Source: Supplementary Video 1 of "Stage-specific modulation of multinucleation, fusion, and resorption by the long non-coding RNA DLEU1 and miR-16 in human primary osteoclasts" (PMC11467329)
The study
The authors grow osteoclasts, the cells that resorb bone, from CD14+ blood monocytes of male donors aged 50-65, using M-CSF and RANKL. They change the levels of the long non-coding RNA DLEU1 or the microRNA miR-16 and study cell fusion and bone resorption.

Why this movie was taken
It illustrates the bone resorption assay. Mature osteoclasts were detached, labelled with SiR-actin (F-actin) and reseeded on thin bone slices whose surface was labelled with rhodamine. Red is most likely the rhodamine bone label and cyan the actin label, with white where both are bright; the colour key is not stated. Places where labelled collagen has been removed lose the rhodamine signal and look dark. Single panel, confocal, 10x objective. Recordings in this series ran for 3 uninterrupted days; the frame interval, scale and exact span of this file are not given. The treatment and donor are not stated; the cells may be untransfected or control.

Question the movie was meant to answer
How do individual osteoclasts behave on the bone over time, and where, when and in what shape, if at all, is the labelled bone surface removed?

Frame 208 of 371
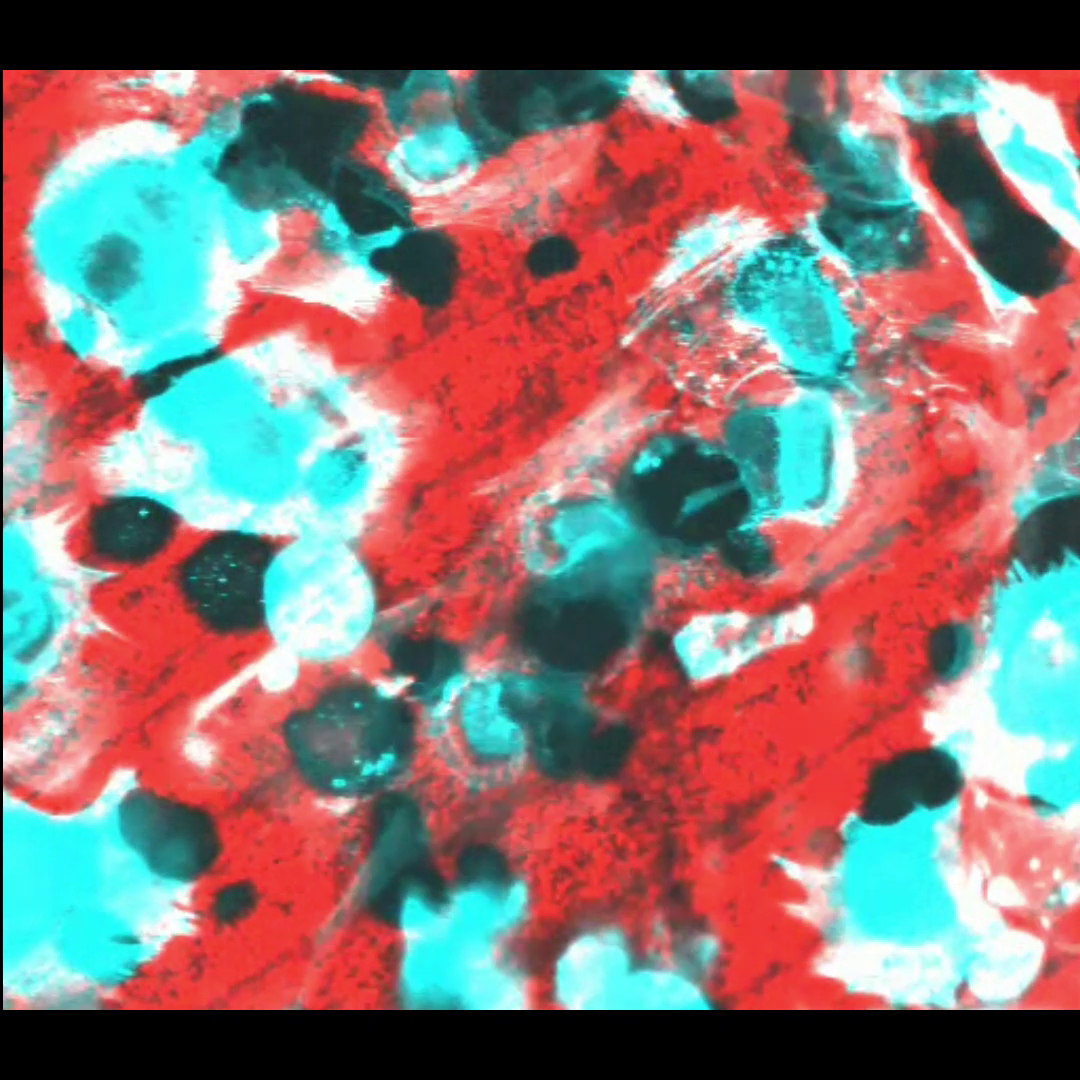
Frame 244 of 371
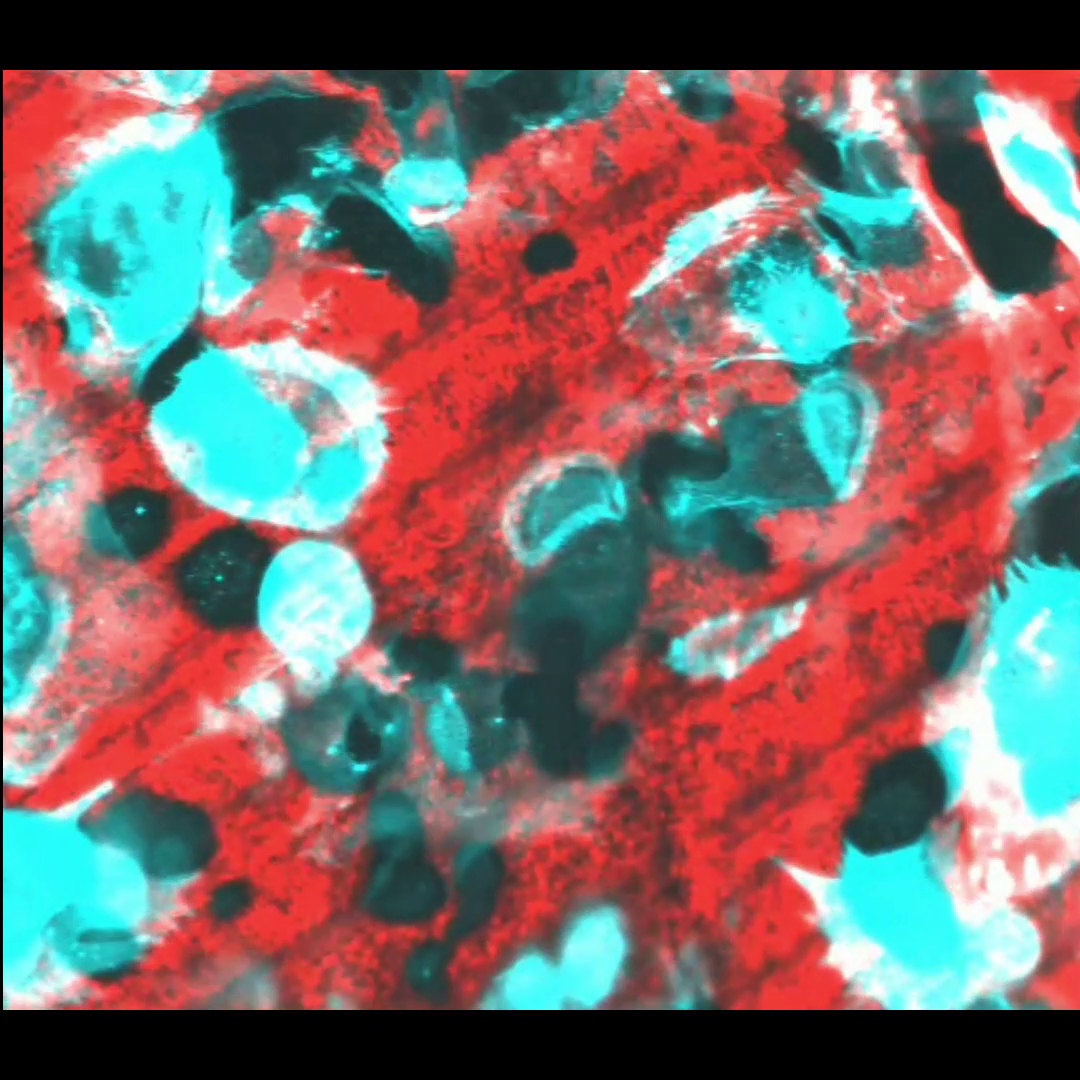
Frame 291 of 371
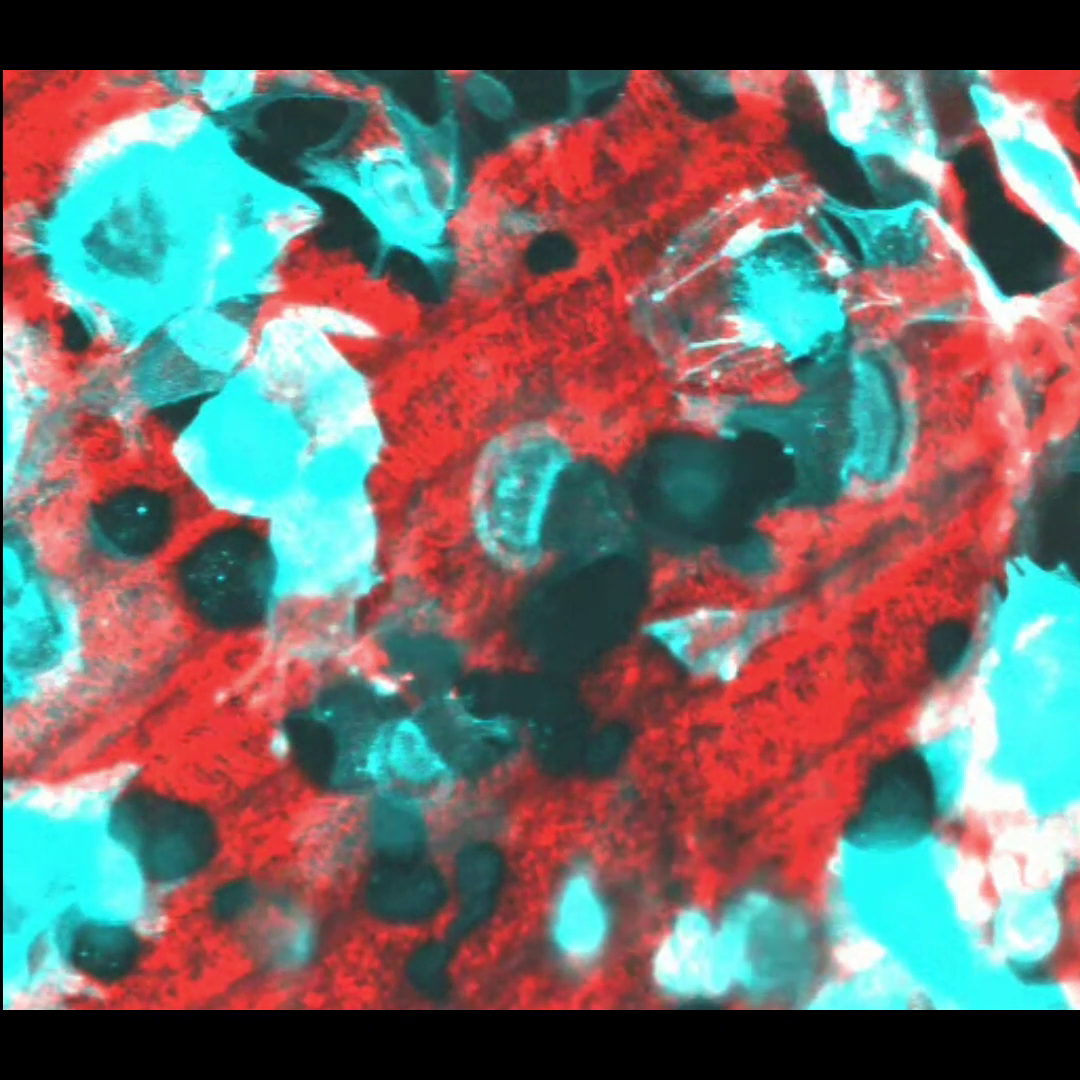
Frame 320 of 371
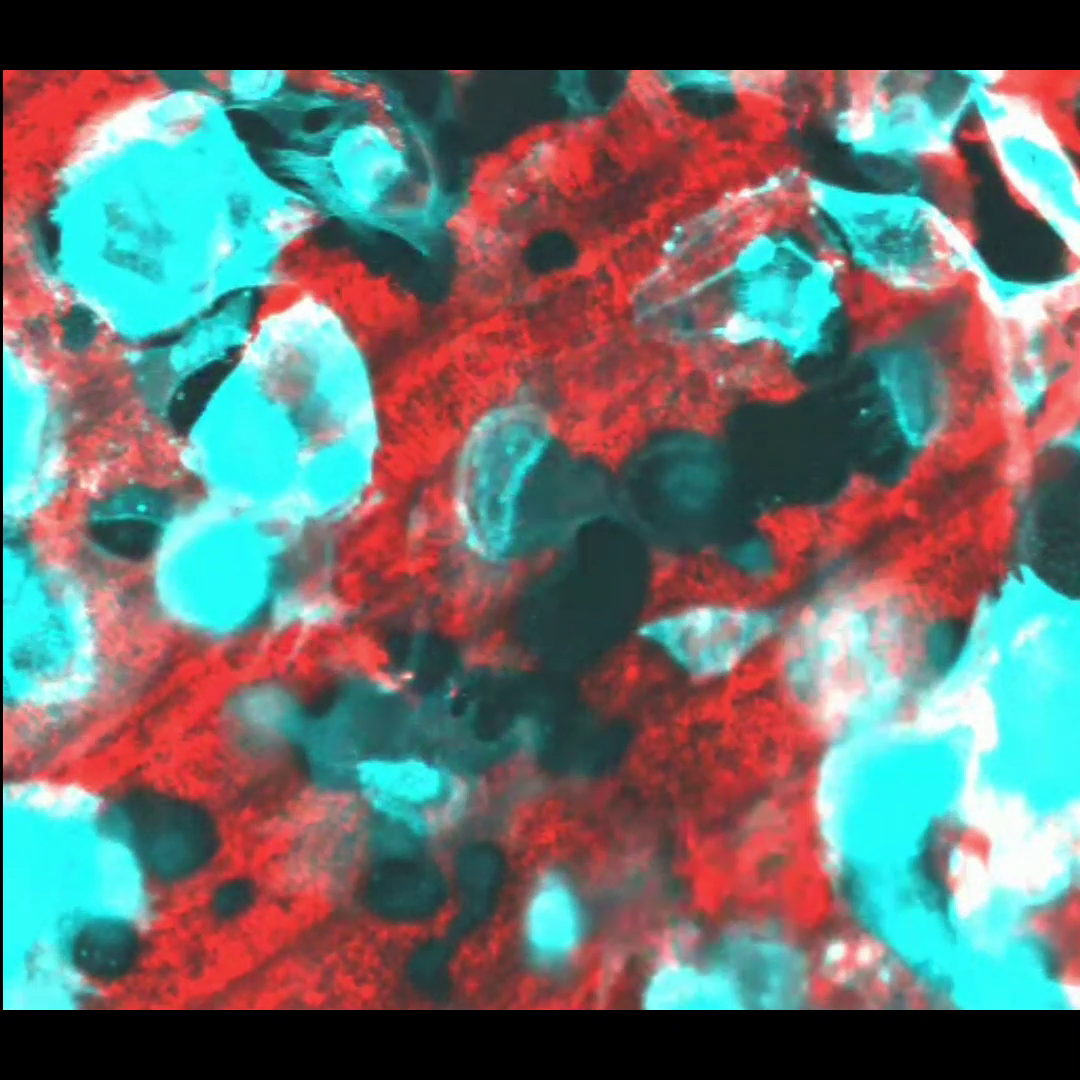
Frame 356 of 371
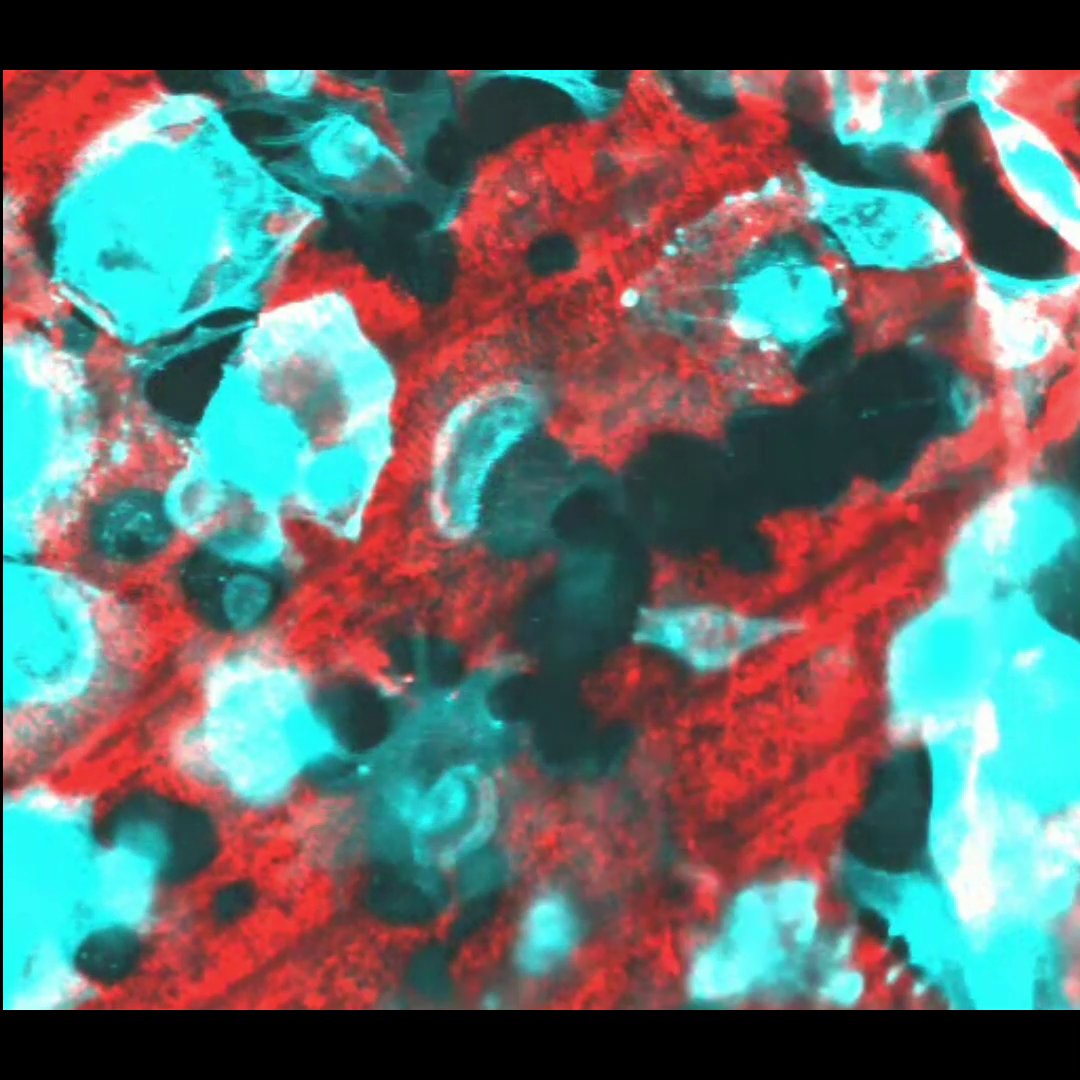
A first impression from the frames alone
The resorbing front may turn steadily through about half a circle instead of making three separate direction changes. Seen: the actin rim over labelled bone lies on the side facing the lower-left pit at about 201-254. It lies to the side and below at 264-285, below at 291-320, and on the opposite side at 327-370. Each position is the next one round in the same sense, and label thins or cavities join as the rim passes. The earlier notes called this clearing in three directions. Inference: the sealing zone may pivot continuously, as a treadmilling arc that steers toward whatever labelled bone remains, giving a curved excavation mode between a round pit and a straight trench. The intermittent narrowing at about 232-264 leaves room for separate rebuilds.

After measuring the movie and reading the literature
A bone-eating cell digs a continuous U-turn
One human osteoclast (1 of 4 moving fronts measured in one movie) dug leftwards until it met an older cavity, then swung its digging edge down and round to the right through roughly 125-150 degrees while its actin seal stayed visible, leaving a hooked trench.

First, the limits: this is one cell, there is no second movie, the cause of the turn could not be established, and neither seal treadmilling nor cavity depth could be tested.

An osteoclast digging a trench carries a crescent of actin, the sealing zone, at its leading edge. The first reader suggested that one such cell turned its front steadily through half a circle. The turn is real in 1 of 4 moving fronts measured, though it is neither quite half a circle nor steady.

The movie holds 206 distinct images among 371 frames, with negligible drift. At 21 min, the interval in earlier related work, these would span 72 h; that is inference. The cell shows a bright inner actin band and an outer arc. The arc lies to the left until about frame 260, below by 280-300, lower right by 320, and right by 340; it then swings back 25-30 degrees.

The bone label gives an independent record. A map of clearing times shows fronts marching left, then fanning down and right. Direction hovered around 200 degrees until frame 261, with one backward step of 47 degrees, then ran 245, 257, 298, 312, 313, 327, 328, 350; the trend holds at three thresholds. One other front stays straight and two bend by 50-60 degrees, so the measurement does not invent a turn.

The actin figure is present in 80 of 80 distinct images from 228 on. Its image-to-image similarity (median 0.945, minimum 0.787) resembles that of the straight front (0.957, 0.735). Three separate events or three cells are therefore unlikely, but fast rebuilding between images remains possible.

Why it turned is open. Labelled bone straight ahead fell to 0.18 just before the turn, the lowest of any front. Yet the side-to-side label difference had been there since frame 150, a labelled patch at lower left was left alone, and across fronts that difference predicts heading changes only weakly: 20 of 33 steps without the focal cell, with correlations that change with the settings. Chance wandering is about as likely as avoidance of old cavities.

In the source paper, Figs 6-8 show the assay; hooked and bent trenches are pictured, and the passages read do not analyse turning. Elsewhere, trench-making seals move without dismantling (PMC5482982), and an osteoclast turn with matching cathepsin K shift has been shown (PMC10978898). Repeated erratic reorientation was reported only under inhibitor, with little resorption. This is a curved trench, well timed, and not a new mode.

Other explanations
1) Separate disassembly and rebuilding of the seal at each heading: about 10%. For: dimmer outer rim at 241-248; correlation dip at 257; sampling probably slower than podosome turnover. Against: intermediate orientations at 270-298 and the band in every distinct image; the straight front has an equal or larger dip. 
2) Different cells supply successive arcs: about 4%. For: crowded field, a bright object passes at 160-178. Against: one figure followed by eye from 190 to 371. 
3) Drift, focus or display: about 1%. Against: drift <=0.3 px, straight front in the same field, three thresholds. 
4) Stagnating, erratic reorientation as under cathepsin K inhibition: about 5%. For: late actin swing-back; cleared area falls to about 430-810 px per 14 frames at 262-331. Against: about 1000-1600 px in most bins before and after, and already dug cavities leave less label to count during the turn. 
Separate question, cause of a real turn: random wandering of heading about 50%. For: middle front wavers with 0.8-1.0 label ahead; weak steering statistics. Against: timing at contact with an older cavity, n = 1.

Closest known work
Nearest: PMC10978898 (opened). States that any change in direction of a resorbing osteoclast goes with a change in position of active cathepsin K, with a figure panel of 'an OC turn'; also describes the seal moving erratically in successive directions with minimal resorption, only under inhibitor. Same: turning with reorientation of the resorbing apparatus. What is left as new: frame-by-frame timing of one large progressive turn with ongoing label clearing. 
PMC5482982 (opened): crescent seal displaced without dismantling in all 154 trench-mode cells, 'tank chain' analogy. Differs: no turning measured in the passages read. 
PMC8042231 (opened): review, sealing zone as a 'navigation wheel' operated by collagen degradation. Differs: no tracked turn at old cavities in the passages read. 
PMC3827903 (opened): crescent rings, but a stepwise layer-by-layer model of trails. 
PMC7460581, PMC6154041 (opened): trench mode; no turning in the passages read. 
PMC4665108 (abstract only): pits versus trenches.

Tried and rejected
Steering by side-to-side label difference: weak and setting-dependent (pooled r 0.22-0.47; without focal cell 0.23-0.46, p 0.007-0.125; focal alone -0.12 to 0.61; lower-right front r -0.73 on 5 steps), so not claimed. The first pooled p of 0.001 ignored which front a step came from; shuffling within fronts gave 0.009 at the same ring and bins (which also drops the last lower-right bin). Intensity dipole failed when the outer arc was split off (190-246 in part, after 338); arc detector failed when the figure closed into a ring (about 273-291, coherence <0.2). Each was used only where its overlay agreed with the picture; guide positions were set by eye. Lower-right front's last bins dropped at the frame edge. A new excavation mode between pit and trench was rejected: translation plus crescent seal is trench mode. No depth or SEM data.

